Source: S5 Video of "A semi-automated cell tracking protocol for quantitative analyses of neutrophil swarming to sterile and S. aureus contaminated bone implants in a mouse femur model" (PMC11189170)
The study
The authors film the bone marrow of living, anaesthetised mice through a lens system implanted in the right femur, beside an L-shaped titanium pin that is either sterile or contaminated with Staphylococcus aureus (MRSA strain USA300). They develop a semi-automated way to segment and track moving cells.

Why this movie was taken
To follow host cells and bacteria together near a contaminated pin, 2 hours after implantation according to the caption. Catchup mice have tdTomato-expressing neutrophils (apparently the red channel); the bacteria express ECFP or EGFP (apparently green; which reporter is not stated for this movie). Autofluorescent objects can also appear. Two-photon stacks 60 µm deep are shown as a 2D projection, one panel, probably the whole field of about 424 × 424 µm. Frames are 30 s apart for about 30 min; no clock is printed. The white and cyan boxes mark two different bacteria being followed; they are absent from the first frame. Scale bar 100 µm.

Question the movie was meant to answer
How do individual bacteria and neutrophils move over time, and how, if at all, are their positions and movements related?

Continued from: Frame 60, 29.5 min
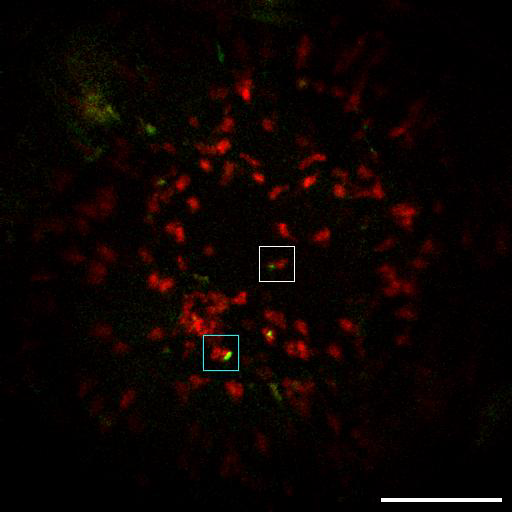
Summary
Neutrophils patrolled the infected marrow by amoeboid crawling. Most moved slowly, with a median near 3 µm/min over two minutes, while the fastest reached 8–16 µm/min; many contacts were brief. Fixed autofluorescent bodies drifted only about 10–14 µm over the movie, so the larger displacements are active migration. *S. aureus* cannot swim.

The upper bacterial signal stayed with neutrophils that reshaped around it, moving only about 13 µm net by 13 min. From about 17 min it travelled with one neutrophil, roughly 83 µm net between 19 and 29.5 min, often at the cell's trailing edge. The lower signal, elongated and probably a cluster, was already moving from about 10 min. It trailed a long tdTomato cell at 13.5–18 min, crossed a fixed autofluorescent body at 21.5–23 min, and drew onto a compact neutrophil at 26.5–27.5 min, ending at its edge.

The lower-left puncta stayed nearly still. One neutrophil lingered within about 22 µm of them for at least the first 13 minutes. After about 22 min others closed in, and coverage of the tissue within 25 µm rose from about 16% to 45%. The field's tdTomato area roughly tripled, by arrival from outside or from other depths.

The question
Partly answered. The upper bacterium's movement is tied to a neutrophil: their paths match at 17.5–20.5 and 25.5–29.5 min, while fixed objects hardly moved. Carriage of the lower signal is probable, best supported at 13.5–18 and 26.5–29.5 min. Attachment and engulfment cannot be separated in projection.

Pursuit of the moving bacteria is not shown: crawlers passed near both without consistently turning toward them. At the stationary puncta, however, neutrophils gathered from several directions, and between about 22 and 29 min the largest rise in tdTomato coverage in the field was centred there. That links position to bacteria without proving an attractant, since damaged tissue could lie in the same place. In a companion sterile-pin film at 2 hours neutrophils also crawl, so crawling alone is not a sign of infection; there their signal fell with time, while it rose beside that film's infected pin. One recording of each cannot settle the difference.

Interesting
1. The upper neutrophil changed from handling its cargo in place to migrating, at about 17 min. Completed uptake could have released it to crawl. The change is fairly clear; the cause is a guess. A pH-sensitive bacterial label with 3D imaging would show whether phagosome acidification precedes departure.

2. The gathering at the puncta followed many minutes in which one neutrophil lingered beside them, so that cell may have acted as a pioneer. In wounded zebrafish, clustering neutrophils release ATP and leukotriene B4 that draw in others (PMC7372224). The accumulation is well supported; swarming and the pioneer's role are guesses. Longer 3D films with sterile pins and blockade of the leukotriene B4 receptor would test them.

3. The lower signal appeared to change neutrophil partners around 25.5–27.5 min. Living *S. aureus* inside moving neutrophils has been proposed to spread infection (PMC6628357), and transfer between cells could spread or contain it; a dim carrier or overlapping depths could mimic transfer. Confidence is low to moderate. Sparse two-colour neutrophil labelling with faster 3D imaging and a membrane marker would reveal the handover.

